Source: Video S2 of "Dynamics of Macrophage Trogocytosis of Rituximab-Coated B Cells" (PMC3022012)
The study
The authors use live microscopy and flow cytometry to study trogocytosis, in which one cell removes surface molecules from another. The removing cells are RAW264.7 mouse macrophages; the targets are Ramos human B lymphoma cells coated with rituximab, an antibody against the surface protein CD20.

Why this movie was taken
It is part of the basic description of the coated Ramos cells when they share a coverslip with adherent RAW cells. No inhibitor is mentioned. Green is rituximab labelled with Alexa Fluor 488, added to the Ramos cells beforehand; grey is the transmitted-light image. Red asterisks mark RAW cells that have captured Ramos cells. Single panel, live imaging on a 37°C heated stage, starting 90 min after the Ramos cells were added; one image every 30 s for about 30 min (60 frames). There is no printed clock. Red scale bar 10 µm. Whether this movie is epifluorescence or confocal is not stated.

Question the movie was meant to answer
What do the position and shape of the coated Ramos cells, and the distribution of the green label, do over time, both in free cells and in those touching RAW cells?

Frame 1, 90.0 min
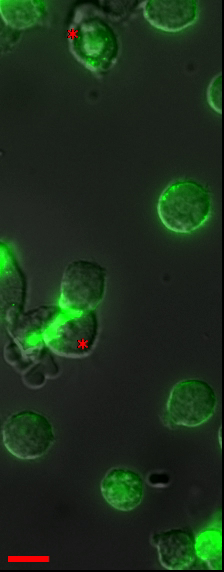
Rituximab binds CD20 on the Ramos B cells and leaves its Fc end exposed, so Fcγ receptors on the RAW macrophages can grip a coated cell. In trogocytosis, known from other work, the macrophage gathers antibody–CD20 complexes at the contact and tears them off with bits of membrane, instead of engulfing the whole target. The label reports rituximab, and so CD20 only while the two remain bound. The movie asks whether rituximab moves on the B cell, and whether contact directs that movement.

At 90 min, capture is already well advanced. In the central cluster, rituximab is concentrated in intense bands where cells press together, while the free surface of the upper partner is dim; this fits complexes drawn into an immune-synapse-like contact, though membrane overlap could add brightness. The other marked macrophage shows bright puncta and a diffuse patch, probably antibody already taken from a target, but a B cell lying over or inside it would look similar.

Free Ramos cells are mostly round, with rituximab around the rim and some uneven patches, perhaps because the bivalent antibody crosslinks CD20. One smaller cell is labelled across its whole face, from surface membrane out of focus, internalised antibody or a damaged cell.

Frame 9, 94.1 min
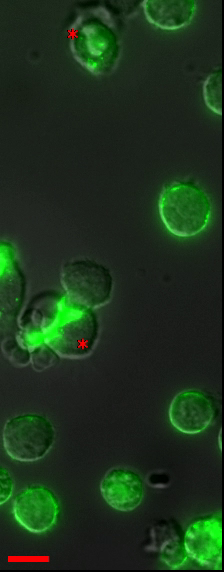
Rituximab stays gathered at the central contact: over four minutes its intense band persists while the upper partner rounds up and shifts slightly away, and the label along that cell's side shrinks back to the junction. Its dim free surface gains no label, so the complexes are probably held there by Fcγ receptors rather than diffusing back, though how much has already been transferred can't be read here. The left partner, already lobed at 90 min, keeps reshaping its rounded, poorly labelled lobes and swells a new one beside the band, perhaps membrane blebs or ruffles.

A free Ramos cell drifts or settles into view, initially carrying a ruffled protrusion with little rituximab while its base is bright. The protrusion is no longer visible by 93.6 min and the cell is round with an uneven bright rim. The free B cell is thus motile at its surface, and CD20 complexes may be excluded from the protrusion. Other free cells largely keep their rim patches, so contact isn't needed for local clustering.

At lower right, the dim neighbour of the bright cell polarises too: it rears up into a ruffled, unlabelled protrusion while its base narrows to a small rounded body, with label along the side facing the bright cell. That body is the neighbour's own rear, so nothing here shows a piece being pulled away.

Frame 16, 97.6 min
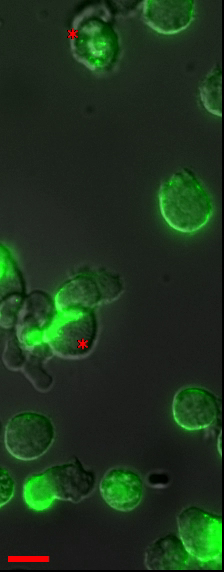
A free Ramos cell polarises within about two minutes, sweeping rituximab into a cap without visible macrophage contact. Its label rings the cell until about 95 min. Its edge then ruffles, and by 96.6 min one side pushes out a protrusion that broadens as the rounded rear narrows and becomes intensely labelled. The nearly unlabelled front supports real exclusion of rituximab–CD20. Probably crosslinked complexes ride rearward cortical actin flow while rear contraction drives cytoplasm forward; shrinking rear membrane would brighten the cap further. Another free cell begins similarly, becoming pear-shaped with a ruffled, weakly labelled tip.

The bright cell at lower right polarises over the same minutes. Its rim label clears from the side facing the open field, which bulges out weakly labelled by 97.1–97.6 min, while rituximab stays intense on its far side. That side runs out of view, so a contact holding label there can't be excluded.

In the central cluster, the upper partner also elongates, its dim ruffled end pointing away from the junction and more label outlining its near side. Earlier I credited Fcγ receptors with holding complexes there; the B cell's own polarity may help gather them. The left partner's lobes lengthen into unlabelled fingers, which suggests continuing protrusion, though whose membrane they are is uncertain.

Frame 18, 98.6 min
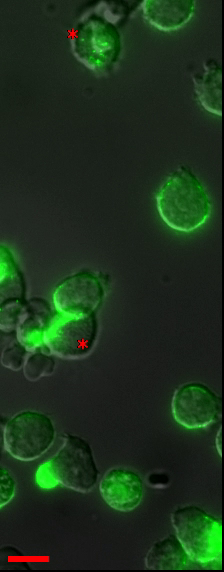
The polarised free Ramos cell finishes squeezing its body forward, leaving rituximab packed into a small rear knob much like the uropod of a migrating lymphocyte. Most of the shrinkage comes in the first 30 s, as the nearly unlabelled front swells into a broad fan; by 98.6 min the front holds most of the cell and a thin, pale sheet reaches toward a round neighbour. Actomyosin contraction at the rear and neck probably drives cytoplasm forward, while crosslinked rituximab–CD20 stays behind, perhaps tethered to rear cortical actin. The knob looks saturated, so its brightness can't show how much more antibody has gathered. The pear-shaped cell keeps its ruffled tip but forms no such cap.

In the central cluster, the upper partner withdraws its dim protrusion and rounds up, yet the junctional band persists, so holding rituximab there doesn't require that elongated shape. The left partner's fingers shorten into rounded lobes, which favours reversible blebs or protrusions over steady outgrowth.

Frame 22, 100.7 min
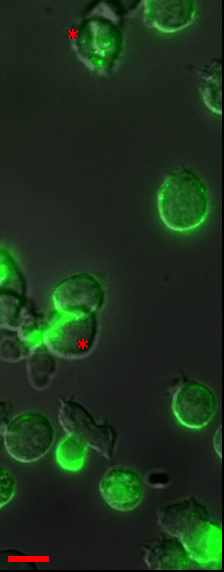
The polarised free Ramos cell re-inflates its rear and splits its front, while rituximab stays capped at the back. The knob swells within 30 s, so the squeeze forward I called finished was reversible; cytoplasm probably flows back as rear contraction relaxes. As the rear widens, its label resolves into a crescent around a dimmer interior, favouring antibody held along the rear membrane over an internalised mass. Meanwhile, the nearly unlabelled front extends two spiky arms in opposite directions, probably competing sites of actin assembly, and becomes a bar joined to the rear by a neck. During the last minute the rear is pulled several micrometres after it, so the cap travels with a crawling cell.

Another free cell sprouts a poorly labelled ruffle from 100.2 min, but keeps its labelled rim; the pear-shaped cell stays egg-shaped, with a ruffled tip and label along its sides and base but no tight cap. Protrusion alone therefore doesn't guarantee capping.

The central contact retains its rituximab band while the left partner's lobes flatten, then one unlabelled bulge lengthens, again bleb-like.

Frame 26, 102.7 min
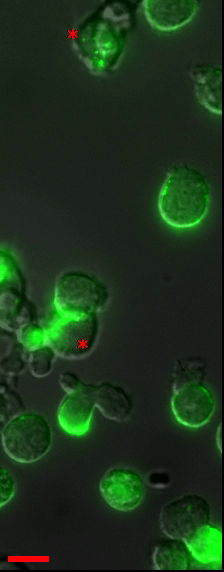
The polarised Ramos cell resolves its split front: one arm retracts while the other persists, with rituximab still capped at the rear. From 101.7 min its neck widens and the rear body swells, then the arm nearer the central cluster rounds up and shrinks to a small bulb, while the opposite arm stays a broad, unlabelled lobe. This supports competing actin sites, with one probably losing assembly and its cytoplasm returning to the body. As the rear expands, the cap opens into a wider crescent with label tapering along the flanks but does not spread over the front, so a narrow neck isn't needed to keep antibody segregated.

The bright cell at lower right takes on the same architecture: from about 101.2 min its weakly labelled front rounds into a large lobe behind a neck, and label changes sharply there. Two cells thus separate antibody-rich and antibody-poor domains at a neck, although this one's far side is out of view.

The free cell that sprouted a ruffle now extends it into a sizeable, nearly unlabelled protrusion by 102.2 min. Rituximab stays around its rounded body but forms no tight cap, so exclusion from the front can precede full capping.

The central junction retains its band as the upper partner ruffles on its dim side. The left partner's long bulge shortens within 30–60 s, again consistent with bleb retraction.

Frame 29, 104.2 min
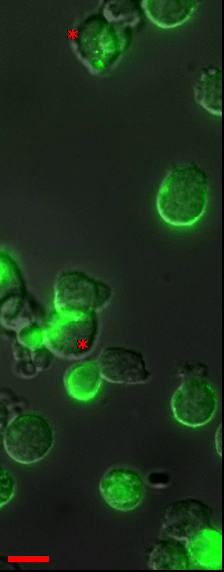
The polarised Ramos cell settles its competition between fronts: by 103.2 min its small bulb is gone, probably resorbed into the body, leaving one unlabelled front joined to a rounded rear. By 104.2 min the rear is more compact and the front has lengthened with a ruffled tip, which suggests cytoplasm moving forward again. Rituximab now extends further around the rear but stops sharply at the neck, so the antibody-rich and antibody-poor domains survive this reshaping, perhaps through cortical anchoring plus restricted exchange at the neck. The cell also moves about 7 µm toward the marked macrophage while its neighbours stay put. This is largely sideways to its front–rear axis, so the cell may be pivoting on its substrate attachment; attraction isn't shown, nor is label transfer.

Two other free cells shorten their weakly labelled ruffles, showing that these too are reversible. In the central cluster, the rituximab band persists while the upper partner re-extends its dim side and the left partner's lobes divide and reshape within 30 s, still bleb-like.

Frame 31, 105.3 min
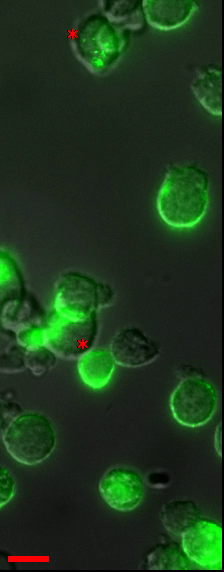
The polarised Ramos cell brings its antibody-rich rear up against the marked central macrophage, a possible new contact. The rear moves about 4 µm, closing the gap by 104.7 min, then stays pressed along the macrophage's edge at 105.3 min. The front swings with it and shortens, so pivoting and cytoplasmic flow could account for this approach without pulling by the macrophage. Rituximab is still densest on the side facing away from the macrophage, and the front remains nearly unlabelled. Fcγ receptors could now engage the coated rear, but any antibody gathering at the contact has not yet appeared after at most about a minute, and apparent touching doesn't prove binding.

In the older contact, the rituximab band persists while the upper partner's dim protrusion narrows into a separate-looking bulb, probably as cortex contracts at its base. The left partner's small lobes swell into two larger ones, then one flattens and the other buds, again resembling blebs.

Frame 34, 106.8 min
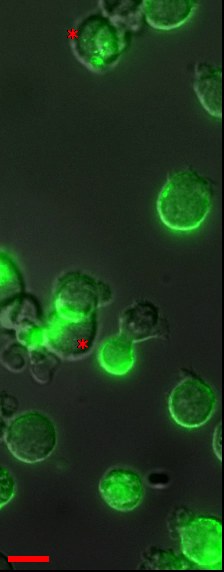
The polarised Ramos cell comes away from the marked macrophage, so the possible new contact did not hold. Its antibody-rich rear still lies against the macrophage at 105.8 min, but a gap opens by 106.3 min and widens by 106.8 min. The nearly unlabelled front moves first, swinging up along the macrophage's flank, and the rear follows about 6 µm over the interval as the neck lengthens, which suggests the front is towing it. Rituximab stays densest at the far rear, with only weak label reaching the neck. No antibody gathers on the macrophage-facing side, and no labelled tether or patch is visibly left behind, so Fcγ receptors probably never engaged firmly.

The older contact keeps its rituximab band. Its left partner extends an unlabelled finger by 106.3 min that shortens and rounds within 30 s, again bleb-like.

At lower right, the bright cell pulls in its antibody-poor front: the lobe shrinks sharply between 105.3 and 105.8 min and is only a ruffled fringe by 106.8 min. Label again outlines the cell's visible edge, though it stays strongest on the far side. This front is separate from the dim neighbour, which still sits beside the bright cell. Polarity thus reverses in this cell too.

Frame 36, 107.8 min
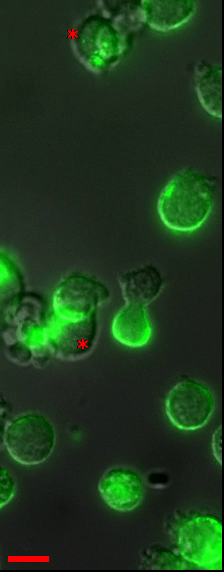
The polarised Ramos cell now crawls front-first past the marked macrophage, carrying its rituximab cap at the rear. Front and rear each advance roughly 8–9 µm in one minute, along the cell's own axis, unlike the earlier sideways swing. That speed is typical of fast amoeboid lymphocytes, so actin-driven front advance coupled to rear contraction is likely. The trailing thread beside the neck is drawn in by 107.8 min, as the neck widens and the rear becomes pear-shaped. The cap opens into a crescent again, yet the front stays nearly unlabelled. A clear gap remains along the macrophage's flank, which further weakens the case for firm Fcγ receptor capture.

In the older contact, the rituximab band persists while the left partner's lower lobes shrink, again bleb-like. The upper partner's bulb broadens back into the body, so it was a constricted protrusion rather than a detached piece.

A small labelled sphere drifts between free cells, possibly shed membrane; its source isn't visible.

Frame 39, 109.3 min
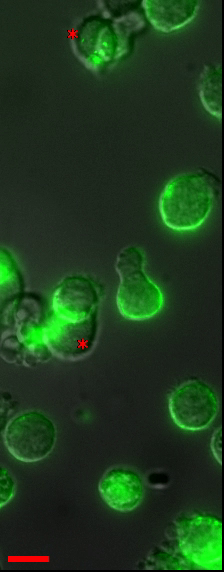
The polarised Ramos cell draws its contents back into the rear and begins to lose its tight rituximab cap. Its front narrows from a broad ruffled lobe to a small knob, while the rear swells and the neck widens. The rear advances about 6–7 µm against roughly 5 µm for the front, so the cell still crawls forward but more slowly, and shortens. Relaxing rear contraction probably lets cytoplasm flow back.

As the rear expands, the thick cap thins to a dimmer rim, as expected if the same antibody covers more stretched-out membrane. By 109.3 min label also runs up one flank past the neck onto the side of the front, so the sharp boundary there is leaking; the cap looks reversible without macrophage contact, though focus may contribute to the dimming.

In the older contact, the rituximab band persists while the upper partner's dim flap retracts. Unlike the free cell's cap, this band stays confined to the junction as its cell rounds up, which fits anchoring by Fcγ receptors, although saturated label would hide a modest loss.

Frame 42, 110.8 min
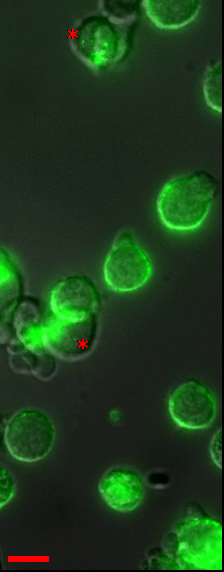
The free Ramos cell finishes depolarising, and its rituximab cap spreads back into a ring. The front first reaches forward with an unlabelled tip (109.8 min), then tapers to a cone and shrinks to a small bump by 110.8 min as the body rounds up. The rear keeps advancing, about 7 µm in 90 s, so the cell shortens mainly by drawing its body up into the front. Label now lines both flanks about as strongly as the rear and thins toward the bump. Probably rearward cortical flow has weakened, letting rituximab–CD20 spread as the neck barrier disappears. This supports a dynamic cap maintained by polarity, rather than a permanently crosslinked aggregate.

The macrophage's junctional band again outlasts these changes. The left partner pushes out large, smooth, unlabelled lobes. At lower right, a similar smooth sphere swells within 30 s and has mostly retracted by 110.8 min, a typical bleb; pressure-driven blebbing thus fits that cell's dim fringe too.

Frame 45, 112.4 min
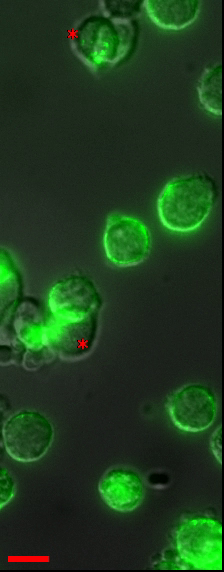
The formerly polarised Ramos cell completes its rounding, and rituximab now rings nearly the whole surface. Its forward bump shrinks to a trace by 111.9 min, when label crosses even the old front. By 112.4 min a small, weakly labelled bump returns beside it, and the brightest arc lies on one forward flank instead of the old rear. Rituximab–CD20 is therefore still mobile enough to redistribute within minutes, which fits loss of rearward cortical flow. A pale fringe at the old rear may be new antibody-poor membrane, or cell motion between the two exposures. The body still advances about 6 µm, so some migration outlasts the tight cap. Its neighbour's antibody-poor ruffle also shrinks.

The central macrophage's contact keeps its rituximab band while the left partner's large lobes shrink and break into smaller ones, again bleb-like. Along the flank of the other marked macrophage, a rounded, labelled outline sharpens, perhaps a wrapped target or a membrane fold; its bright puncta stay put, with no visible transfer.

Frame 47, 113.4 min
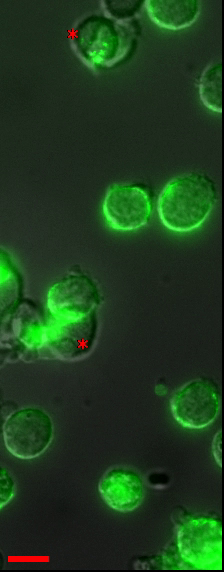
The formerly polarised Ramos cell keeps moving without rebuilding a front and rear, then slows beside a round free neighbour. It travels about 5 µm in the first 30 s and 2–3 µm in the next, while its neighbours stay put, so bulk flow is unlikely. Residual cortical contractility or loose, rolling attachment could drive this. Rituximab still rings the cell, but its brightest arc shifts to the trailing flank by 113.4 min, with only small pale ruffles, so a weak rearward bias may be returning. The pale rear fringe disappears as the cell slows, which favours motion between exposures over the new membrane I suggested.

A labelled sphere, first blurred and already separate, drifts into focus beside another free cell; it is probably shed membrane, but is not seen budding here.

The central macrophage retains its rituximab band while its left partner's lower lobes flatten and the upper partner's dim side sprouts small bumps. In the other marked macrophage, the lower bright puncta begin to run together into one lobed patch, while a separate punctum above stays put. This fits compartments of captured antibody clustering or fusing, though a focus change could blur neighbours together; no new transfer is visible.

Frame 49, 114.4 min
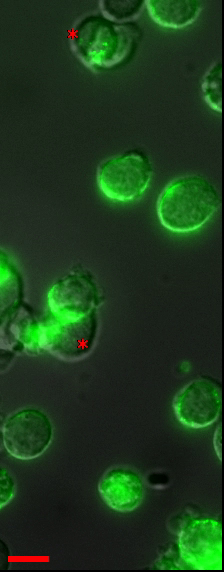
The formerly polarised Ramos cell rebuilds a front–rear bias and moves off from its round neighbour. It advances steadily, about 3.5–4 µm in each 30 s, while the neighbour stays put. By 113.9 min rituximab thickens into a crescent on the trailing flank, with a beaded rim still visible opposite. By 114.4 min the forward side has lost much of that label and bears a pale ruffle. Renewed rearward cortical flow probably sweeps rituximab–CD20 back, so capping can restart within about a minute without macrophage contact. The crescent keeps its orientation, which argues against the in-plane rolling I suggested. No tight neck forms, so a broad crescent needs only mild polarity.

A cell at the field's edge develops an indented, weakly labelled margin. The labelled sphere drifts freely, confirming that it isn't tethered.

The central macrophage keeps its rituximab band. A small rounded lobe appears beside it at 113.9 min and is gone by 114.4 min, again bleb-like, while the upper partner's dim side ruffles further.

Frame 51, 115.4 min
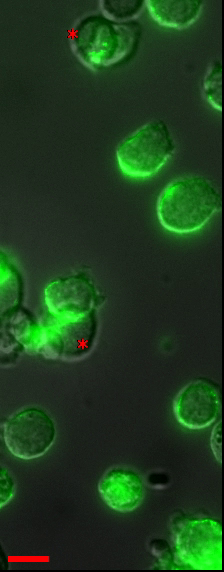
The free Ramos cell consolidates its renewed polarity, concentrating rituximab into a thick rear crescent as it pushes out a broad, angular front. Most of this happens by 114.9 min: the front advances about 6 µm and the rear about 5.5 µm, the forward rim loses its remaining beaded label, and a ruffled, weakly labelled edge replaces it. Over the next 30 s the cell advances only about 2–3 µm, yet the cap stays at the rear and label tapers along the flanks. Antibody segregation therefore doesn't depend closely on speed; ongoing rearward cortical flow, or anchoring at the rear, probably maintains it. Again no neck forms, so the front–rear boundary needs no constriction.

The central macrophage keeps its rituximab band while a pale, rounded lobe appears beneath it by 115.4 min and the left partner's lobes reshape, again bleb-like. The upper partner flattens, still ruffling on its dim side. In the other marked macrophage, the lower puncta stay joined in a lobed patch, so their merging was not a flicker. At lower right, a dark rounded body appears beside the bright cell, perhaps another bleb; its attachment isn't clear.

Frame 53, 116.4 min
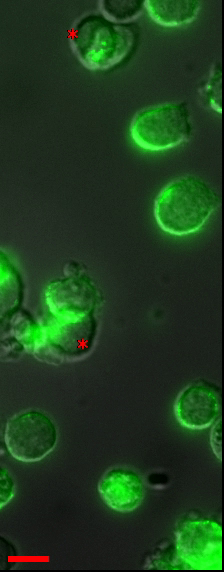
The free Ramos cell migrates steadily while keeping its rituximab cap, advancing about 3–3.5 µm in each 30 s. The thick crescent stays on the trailing side and tapers along the flanks. Meanwhile its flattened, weakly labelled ruffled front swings toward one side and the body lengthens by 116.4 min. The cell may be starting to steer by shifting actin assembly along the front, with rearward flow still holding crosslinked rituximab–CD20 behind.

Its round neighbour has more label on one side and a pale tip opposite, with a flank patch that persists, yet it barely moves. Asymmetric rituximab alone therefore doesn't mean crawling.

At the central contact, the rituximab band persists while the upper partner pushes out a nearly unlabelled round lobe within the last 30 s, bleb-like. The pale lobe beneath the macrophage flattens. At lower right, the dark rounded body sinks into a ragged fringe by 116.4 min, favouring an attached bleb that retracted.

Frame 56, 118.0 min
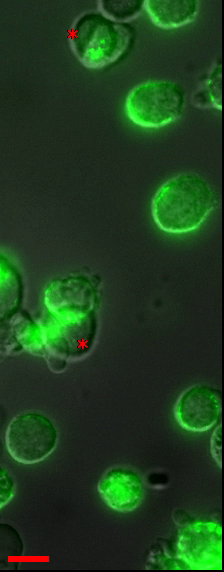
The free Ramos cell loses its ruffled front and slips sideways and slightly backward, yet keeps its rituximab crescent. It advances about 2.5 µm while its front remains ruffled to 116.9 min, slows by 117.5 min, then shifts about 3.5 µm away from the edge cell by 118.0 min as its front smooths. Actin assembly at the front is probably weakening, while the cap persists through cortical anchoring or residual rearward flow. The cap thus doesn't dictate travel direction.

The edge cell swells an unlabelled, rounded bleb within 30 s, reaching the Ramos cell's front or nearly so at 117.5 min, before a gap opens. Contact might have prompted the front's retreat, but spontaneous repolarisation fits equally well; no label passes between them.

The central macrophage's rituximab band persists while a smooth, unlabelled lobe balloons from its lower edge in the last 30 s. The upper partner's large lobe shrinks as smaller ones bud. Both look like blebs and leave the junctional label undisturbed.

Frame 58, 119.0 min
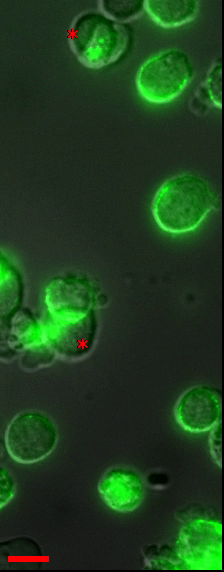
The free Ramos cell starts moving again and turns, and its rituximab crescent ends up behind it. It advances about 4 µm in the first 30 s and 3 µm in the next, passing the edge cell while its round neighbour stays put. The thick crescent and its sharp flank end rotate together by roughly 20–30°. This favours a turn of the whole cell over antibody sliding around a fixed body, probably as actin assembly resumes on the weakly labelled side. I said the cap doesn't dictate direction; its quick realignment suggests the backward slip was only brief. The front stays smooth, so migration doesn't need an obvious ruffle. The edge cell's bleb again nearly touches at 118.5 min, then splits into smaller lobes, with no label passing.

The central macrophage keeps its rituximab band while its lower lobe swells, then flattens by 119.0 min, and the upper partner buds a small bleb. A nearly unlabelled cell near the lower edge pushes out a broad lobe within 30 s, probably another bleb.

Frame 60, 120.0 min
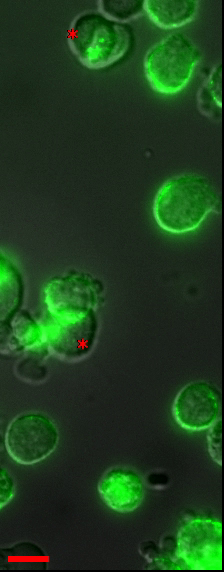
The free Ramos cell, still polarised, stretches as it crawls, its front outpacing its rituximab-capped rear. The front advances about 2 µm in each 30 s and the rear only 1–1.5 µm, so the rounded body becomes longer with an angular, weakly labelled tip that ends close to another free cell. Actin-driven protrusion is probably outrunning rear contraction. The crescent swings a little further behind the new direction, with beaded label tapering up both flanks, consistent with rearward cortical flow following each turn. The edge cell's small lobes give way to one larger unlabelled bleb by 120.0 min.

The central macrophage's rituximab band again stays put, while its lower lobe lengthens, then rounds into a bulb with a barely visible neck; a narrowed bleb fits, but detachment can't be excluded. The upper partner buds more small blebs on its dim side. Over these 30 min, one free cell thus builds, loses and rebuilds a cap without lasting macrophage contact, whereas the central contact stays intensely labelled throughout.

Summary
Rituximab is known from other work to gather CD20 into membrane rafts (PMC5632755), and it offers its Fc end to Fcγ receptors on RAW macrophages. By 90 min the central macrophage already held rituximab in bright bands at its contacts, and these persisted to 120 min while its partners rounded up, ruffled and blebbed. Fcγ receptor anchoring probably explains that stability.

One free Ramos cell polarised at about 96 min, packing rituximab into a uropod-like rear behind a nearly unlabelled front. It split and resolved its front (100–103 min), lay against the central macrophage from 104.7 to about 106 min without lasting capture, then crawled away. Its cap spread to a near-complete ring by 112.4 min, re-formed as a crescent by about 115 min, and stayed through a turn to 120 min. The bright lower-right cell, partly out of view, also extended an antibody-poor front (from about 97 min) behind a neck and withdrew it at 105–107 min. Rearward cortical flow and rear contraction probably drive these cycles. Other free cells put out weakly labelled ruffles but mostly kept their rim label. In the other marked macrophage, lower bright puncta, perhaps captured antibody, merged into one patch from about 113 min.

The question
The movie answers this partly. Free cells are clear: most stay round with rim label (90.0 min), while one caps (102.7 min), loosens its cap (109.3 min), rebuilds it (114.4 min) and migrates with it (120.0 min). Label distribution therefore changes without visible macrophage contact, although contact before 90 min can't be excluded.

In contacting cells, rituximab stays concentrated at the junction in every frame. Label comes to outline more of the upper partner, through redistribution, rotation or focus. Its face also looks brighter by 120 min, but so do uninvolved free cells, by about half, so this is no evidence of added antibody. The bands formed before filming, their label is saturated, and overlapping membranes obscure ownership, so recruitment and transfer are not directly shown.

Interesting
1. Rituximab capping is reversible and follows polarity. Antibody-rich rears might bias where macrophages grip. I am confident of the full cycle in one cell here; the lower-right cell shows a partial one, and Video S1 of the same study, with a single Ramos cell in view, shows a cap loosening and re-forming. Mechanism and frequency remain open. Test: image actin and myosin, inhibit each, and compare intact rituximab with monovalent Fab.

2. The capped cell lay against a macrophage for about a minute and left without visible label loss. In Video S3 of the same study, label gathered and broke up at a contact over roughly 10 min, so this contact may have been too brief; Fcγ receptors may instead have been occupied, or the contact only apparent. Confidence is low, from one event. Test: take confocal z-stacks, and compare fresh macrophages with already engaged ones while varying contact time.

3. Bleb-like lobes recur beside the central contact and on the lower-right cell. Membrane removal or antibody crosslinking might weaken the cortex, or the cells may be injured. The blebbing is fairly certain; its cause and, at the contact, the owning cell are not. Test: label each cell's membrane separately, add annexin V and a viability dye, and compare Fcγ receptor blockade with uncoated cells.

